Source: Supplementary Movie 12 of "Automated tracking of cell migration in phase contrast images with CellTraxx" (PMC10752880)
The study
The authors present CellTraxx, software that segments and tracks unlabelled cells in phase contrast time-lapse images, and test it on several cell lines and migration assays.

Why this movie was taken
It is the test on cells embedded in a matrix. MDA-MB-231 human breast adenocarcinoma cells were seeded on a thin layer of rat tail collagen I and covered with a second collagen layer; imaging began about 45 min after medium was added. No drug treatment is described. Single panel, phase contrast, 10X objective, Incucyte S3, one image every 10 min for 18 h. There is no fluorescence: the colours are added by the software. Each coloured dot marks a cell in a valid track (one that meets the user's settings, such as minimum length) and the line behind it is its path; colours only distinguish tracks. Cells without a dot are not in a valid track in that frame. The paper attributes small dark spots or fibres in the background to the collagen. The thin rectangle is probably the analysis border (not labelled). Scale bar 100 µm; no clock is printed.

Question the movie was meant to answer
How do these cells move within collagen over time, and can the software find and follow them there?

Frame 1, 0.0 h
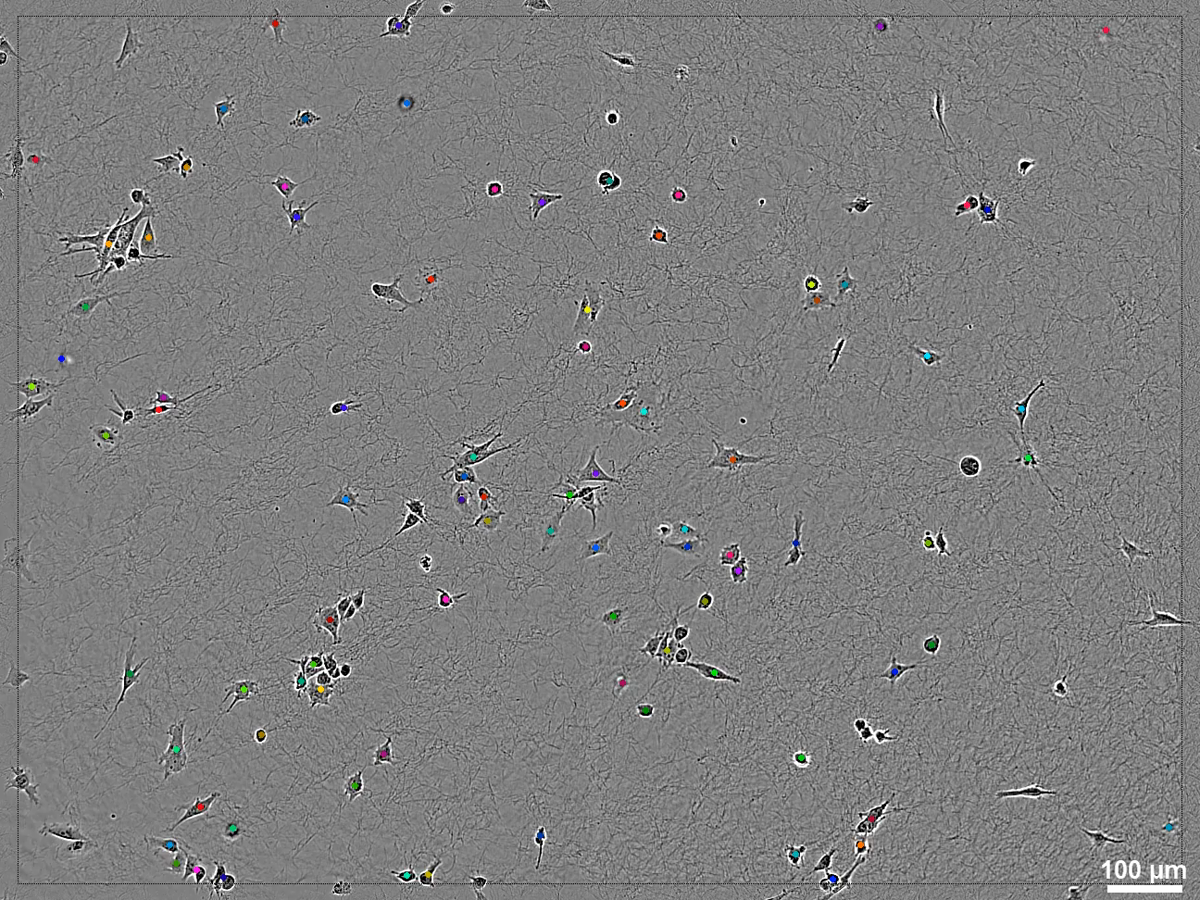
MDA-MB-231 cells, a mesenchymal-like, invasive breast cancer line, lie here between two layers of collagen I, so most probably crawl near the interface with matrix both above and below them. In other work, such cells grip collagen through integrins, chiefly α2β1, extend actin-driven protrusions along fibres, and pull the body forward by actomyosin contraction. Where pores are tighter than the nucleus, they squeeze through or cut fibres with proteases such as MT1-MMP. The experiment asks how far and how persistently individual cells travel under these constraints over 18 h.

The population is already engaging the matrix, but unevenly. Many cells are spindle-shaped or stellate, with thin processes reaching among the fibres, while others remain compact and round; these may not have spread yet, or may be dividing, dying or moving in a rounded mode, which one frame cannot separate. Most cells are single, with a few tight clusters. Fibres appear gathered into strands radiating from some cells and groups, notably near the centre, suggesting that cells are already pulling on the gel, although alignment during gelation could look similar. No paths exist yet, so shape indicates possible polarity but not movement.

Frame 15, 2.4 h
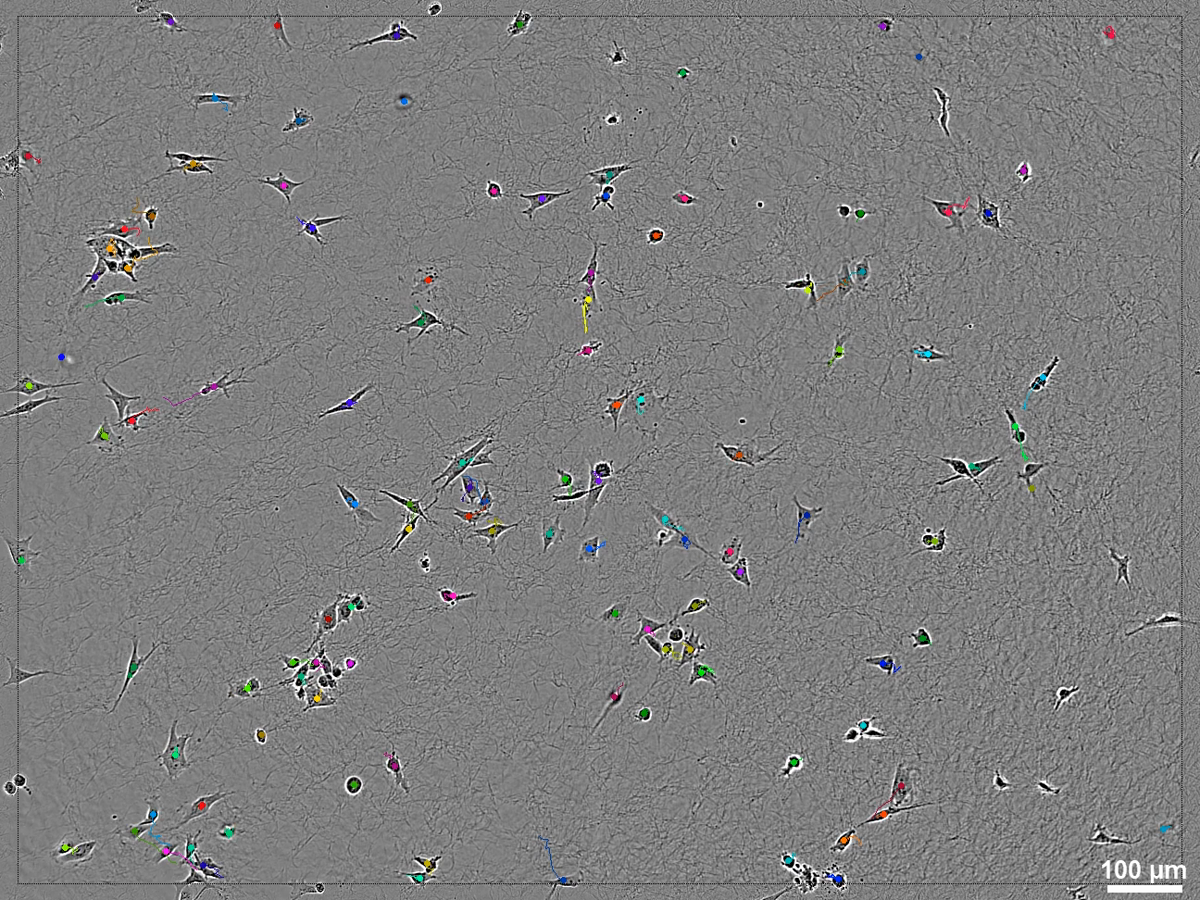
The cells are now shifting from attachment to polarised crawling, while some divide within the gel. Several short or compact cells have drawn out into spindles or stars, probably as integrin adhesions mature and let actin protrusions pull. Migration is very uneven: one cell left its neighbour and travelled roughly 70 µm along a pre-existing collagen strand, while the neighbour moved the opposite way. That fits contact guidance, though one case cannot prove it. Another crawled up to a round cell, then reversed along nearly the same line, as if fibres offered a two-way track. Most cells have barely left their starting points.

Some of the earlier rounding was mitotic, and two large cells divided abnormally. A central cell is a sphere by 0.7 h with a three-armed dark figure inside, probably chromosomes on a tripolar spindle, and splits into three bodies by 1.3 h, each sending out processes. The large sphere on the right side pulls apart by 0.7 h and has three lobes by 0.8 h, which respread into crossing spindles. Both fit multipolar division, as expected of cells with extra centrosomes or doubled genomes. The central cell's neighbour is round by 2.0 h, perhaps entering mitosis. Other small round cells stay round and nearly still, so they may be unspread or dying.

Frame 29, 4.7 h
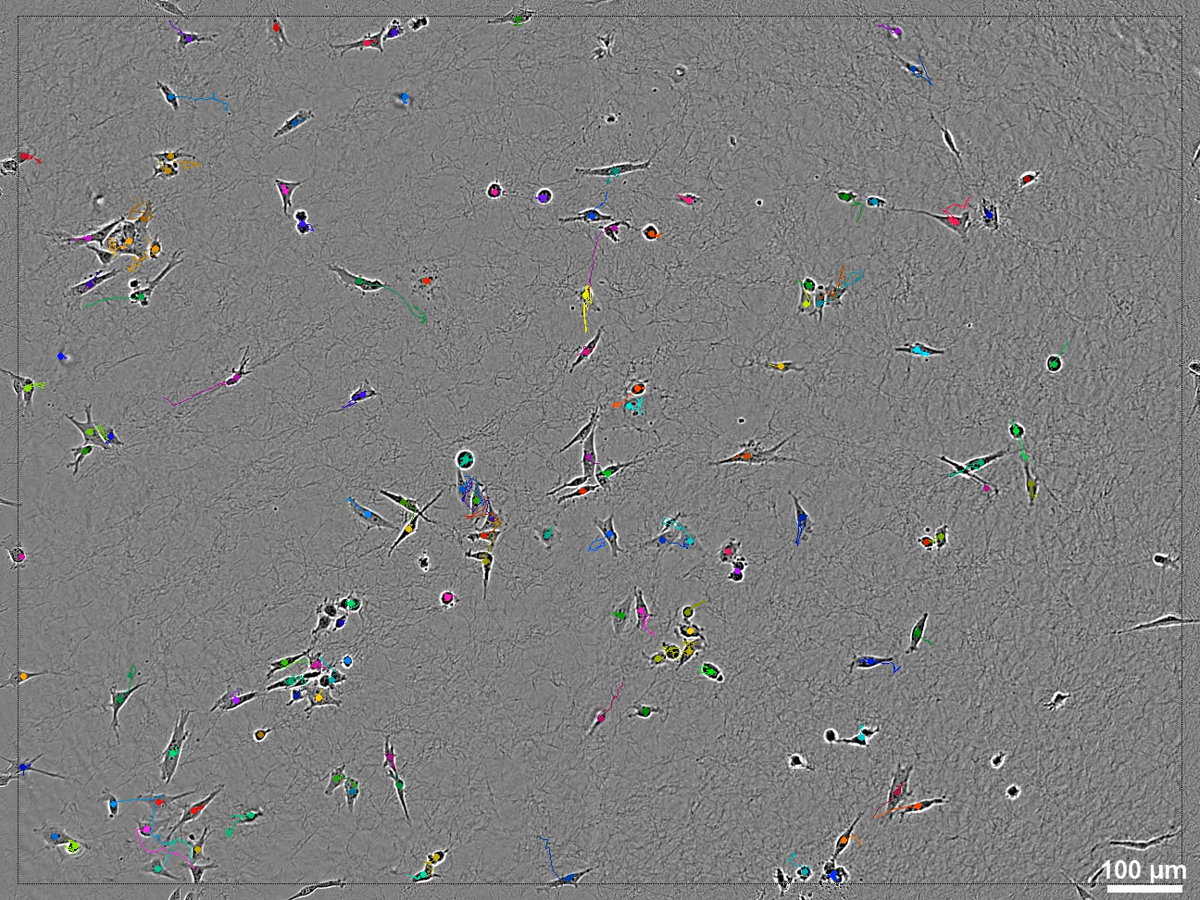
Fast migration proves intermittent, as individual cells switch between pausing and crawling. The early runner on the left-hand strand adds only about 30 µm and slows. Meanwhile, a stellate cell in the upper left that had hardly moved becomes a spindle and travels close to 100 µm, mostly after 3.5 h. The switch probably reflects one protrusion winning, so that adhesion and actomyosin pulling align along a single axis. In the upper centre, one of two aligned cells moves nearly 70 µm along their shared line, leaving its partner behind. This again fits contact guidance.

Division interrupts crawling. Two spindle cells, one in the upper left and one right of centre, are round by 4.4 h and paired bodies by 4.7 h. The central neighbour that was round at 2.0 h gives two bodies by 2.7 h, an ordinary division beside the earlier three-way one. A large sphere now above the central group is probably another mitosis. Rounding alone is not proof: a lower-right cell rounds near 3.2 h, then elongates again without dividing.

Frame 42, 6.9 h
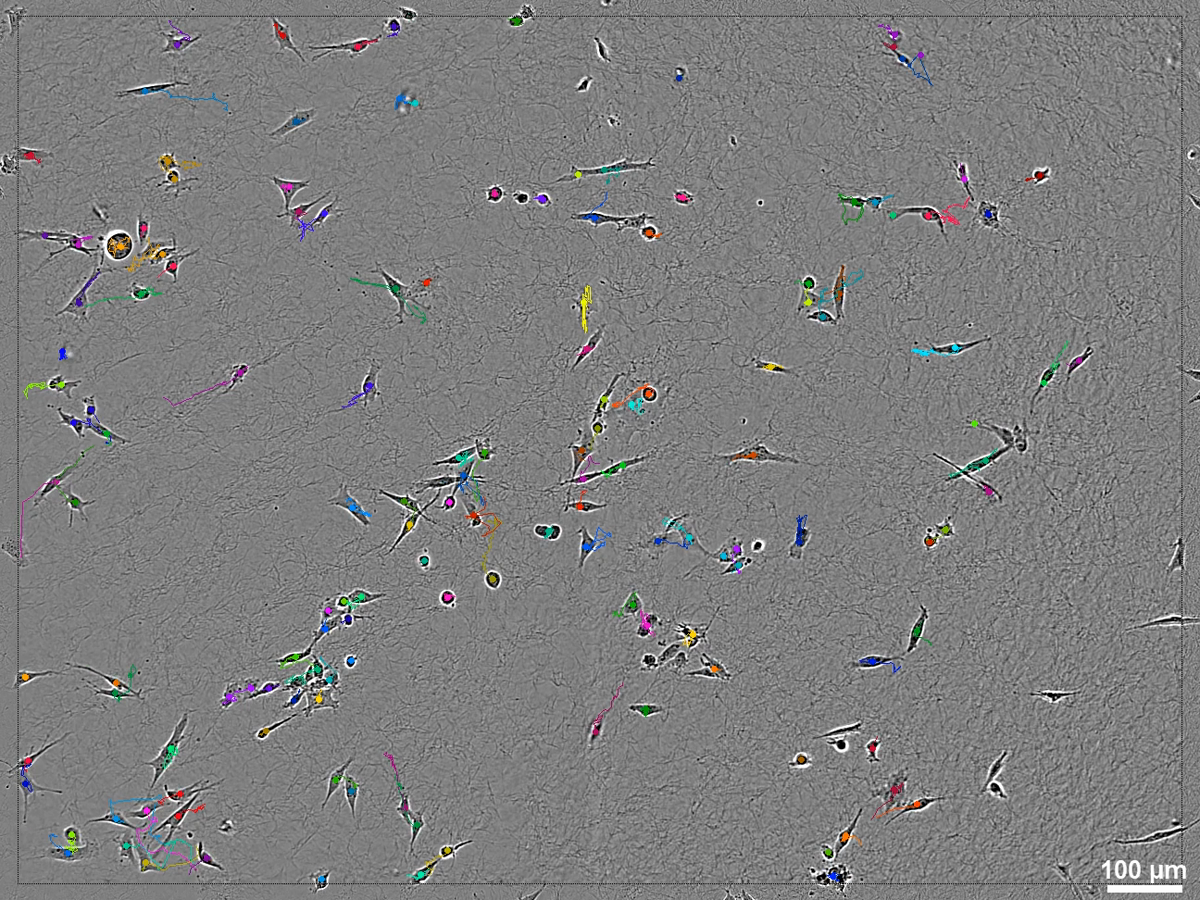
Cell division now remodels the population as much as crawling does. A lower-left spindle retracts, is round by 5.4 h, forms two bodies by 5.7 h, and its daughters lie as aligned spindles by 6.9 h. They probably regrow along retained adhesions and neighbouring fibres. The sphere above the central group has also given way to spread cells, supporting mitosis, and a flat cell near the centre rounds and becomes two bodies by 6.9 h. In the upper left, an unusually large spread cell becomes a sphere by 6.2 h and remains undivided. It may be a polyploid cell in prolonged mitosis, but dying or detaching remains possible.

Crawling remains reversible. The stellate cell that ran nearly 100 µm has turned back roughly 50 µm close to its old route, supporting two-way guidance, while the left-hand strand runner has nearly stalled. The long straight path at the left edge is probably a tracking swap, since the original compact cell stays behind.

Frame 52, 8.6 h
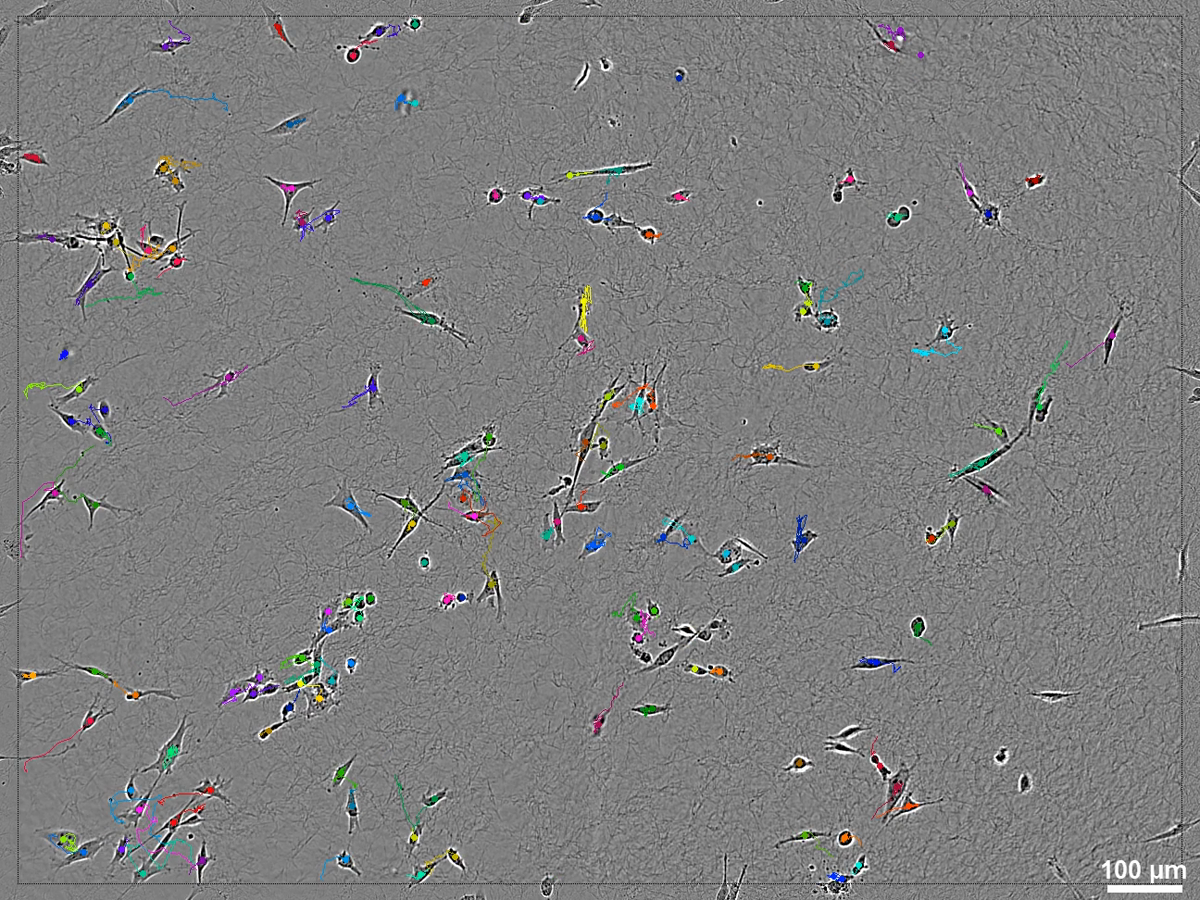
Mitotic exit and matrix re-engagement now run alongside crawling. The unusually large sphere in the upper left breaks up by 7.2 h into two lobed masses, which draw out into two long, parallel bodies by 7.7 h and extend long processes by 8.6 h. That argues against death or detachment and favours a completed mitosis, although crowding hides whether there were more than two daughters. Near the centre, another sphere becomes two bodies by 7.2 h, and these send processes out among radiating fibres. Below the central group, a stellate cell that rounded at 6.9 h is two bodies by 7.4 h, and its daughters respread in contact. Daughters probably rebuild integrin adhesions and pull on the gel soon after cytokinesis. In the upper right, a long spindle at 7.7 h rounds by 8.2 h and is paired by 8.6 h. A spindle in the lower right has also just rounded, perhaps for mitosis.

Some cells crawl persistently: one right of centre advances about 60 µm along a nearly straight line at a fairly steady pace, while a cell near the lower-left edge covers roughly 100 µm inward. The left-hand strand runner has turned and starts back along its own route. Many others only change shape in place, so motility remains highly uneven.

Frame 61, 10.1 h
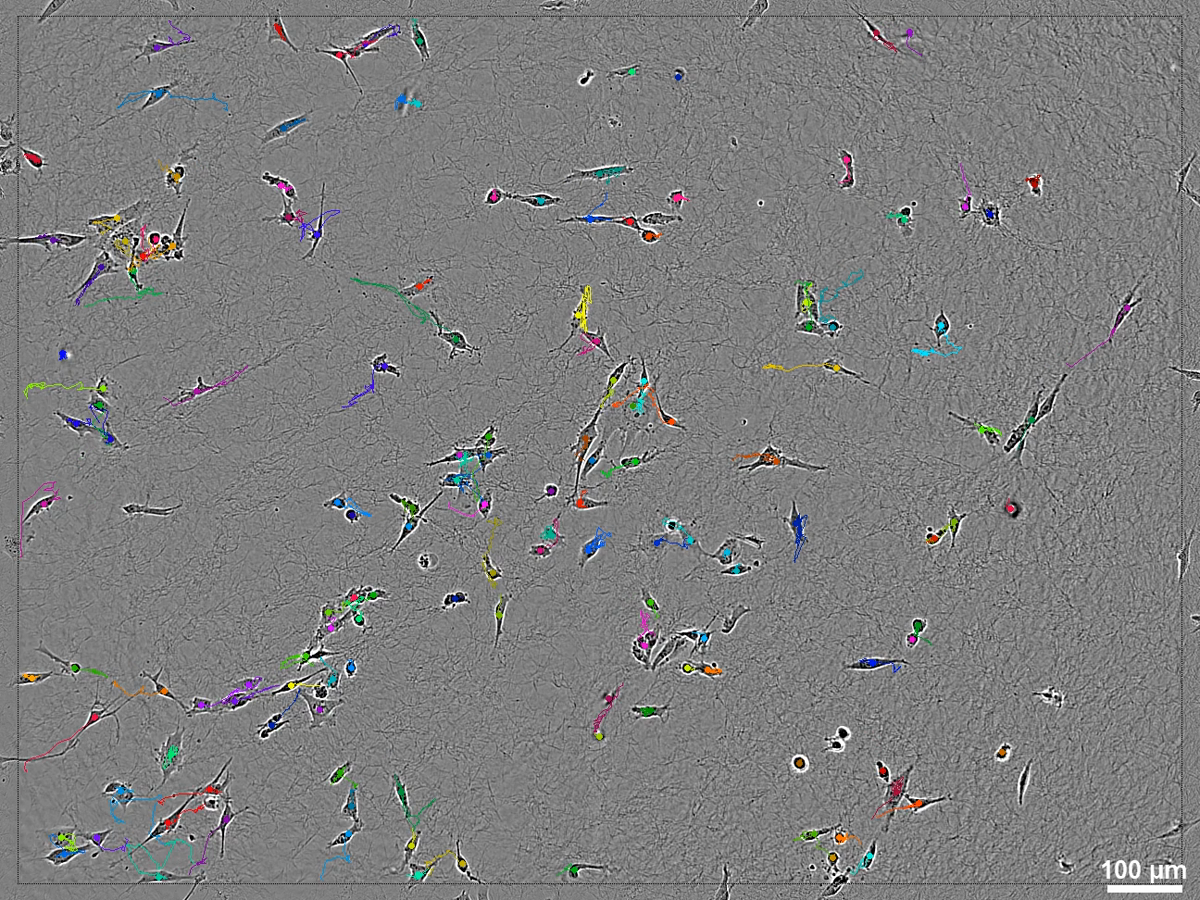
Mitosis repeatedly interrupts adhesion and crawling, but daughters soon regain polarity. A spindle left of centre detaches its processes, becomes a sphere by 9.1 h, stays round through 9.6 h and is two irregular bodies by 9.8 h. This probably reflects cortical actomyosin tension rounding the cell, then adhesion rebuilding after cytokinesis. A round cell on the right becomes a pair, as does the recently rounded lower-right cell, and a spindle near the right edge is round by 9.3 h and two bodies by 9.6 h. By contrast, a small lobed cell left of centre that never spread swells a pale, clear bleb from 9.9 h, probably because it is dying and its membrane is failing.

Crawling remains guided and reversible. The left-hand strand runner retraces about 45 µm of its strand, and an upper-left spindle retraces about 50 µm of its own path, while a long spindle on the right slides along a shared axis to its neighbour. The steady cell right of centre advances another 30 µm. Below the central group, the two daughters of the 7.4 h division now crawl apart in opposite directions along one line, to about 60 µm. Sisters that probably share the same fibres have taken opposite ends of the same track.

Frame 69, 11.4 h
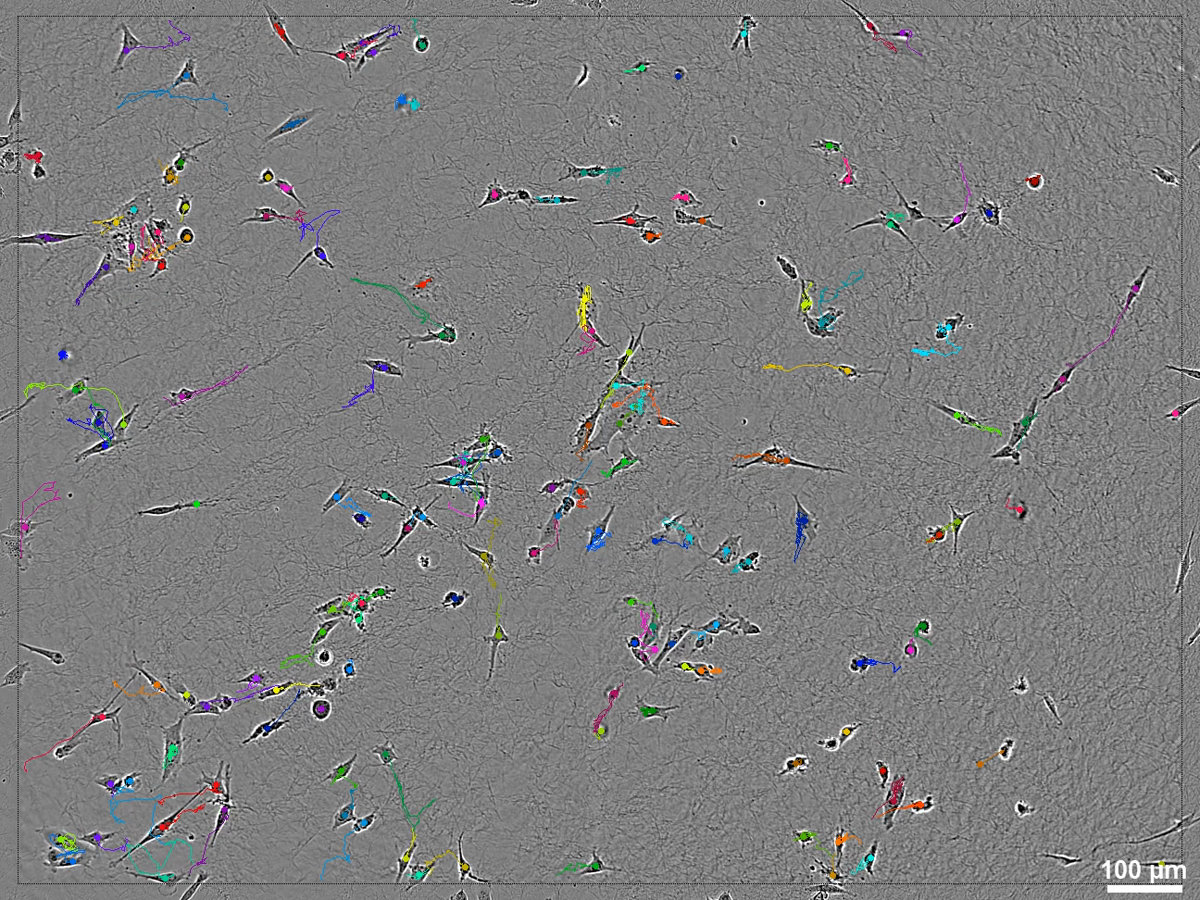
Individual cells keep repolarising, and a crowded strand does not necessarily stop crawling. In the central group, a small cell lying beside a long spindle barely moves until about 10.6 h, then travels roughly 65 µm along the spindle's axis and into the neighbouring cells. It probably follows collagen aligned by earlier traction, although it could also be using the spindle itself as a guide. Below them, the two daughters continue apart, from about 60 to 110 µm; the lower one keeps a long leading process while short side branches sprout from its body, so one dominant front holds its direction despite competitors. The upper-left cell that had retraced its path turns again, moves about 40 µm and becomes three-pointed, perhaps as protrusions compete for dominance. The left-hand strand runner is almost back where it began.

Mitotic rounding also continues. A spindle near the upper-left border is a sphere by 10.9 h, and two cells in the lower-left strand are round by 11.3 h; none has visibly divided. The paired daughters in the upper right have separated and are respreading, consistent with renewed adhesion.

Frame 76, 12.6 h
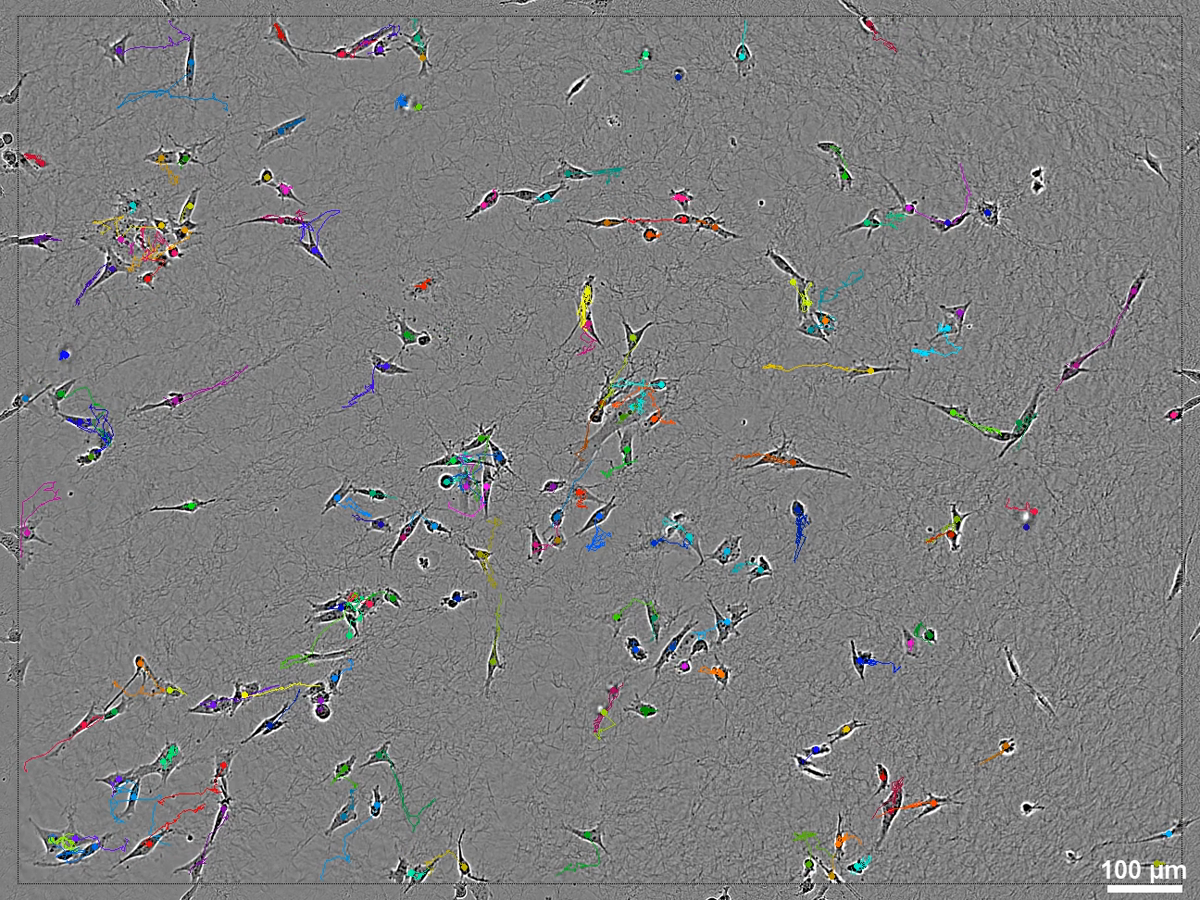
Spreading cells keep resolving into a single crawling axis while mitosis continues across the population. In the upper centre, two elongated bodies emerge from what looked like one spindle. One stays nearly still, while the other crawls about 70 µm steadily along their shared line to the neighbouring cells. No rounding preceded this, so overlapping cells separating is more likely than division. Below the central group, the lower daughter draws in its side branches, becomes a plain spindle again and gains roughly 35 µm. A three-pointed cell near the upper-left corner becomes a long spindle crosswise to its old path, so a previously used route does not fix polarity.

The sphere near the upper-left border and the upper one in the lower-left strand are each two bodies by 11.8 h and then spread or elongate, supporting mitosis. A round upper-right cell is also paired by 11.8 h. In the central group a spindle pulls in its lower process by 11.8 h and becomes a teardrop still anchored at its upper end; this looks like a cell letting go at one end to move, not mitotic rounding. A spindle in the cluster to its left is a true sphere by 12.3 h, perhaps entering mitosis, but has not divided.

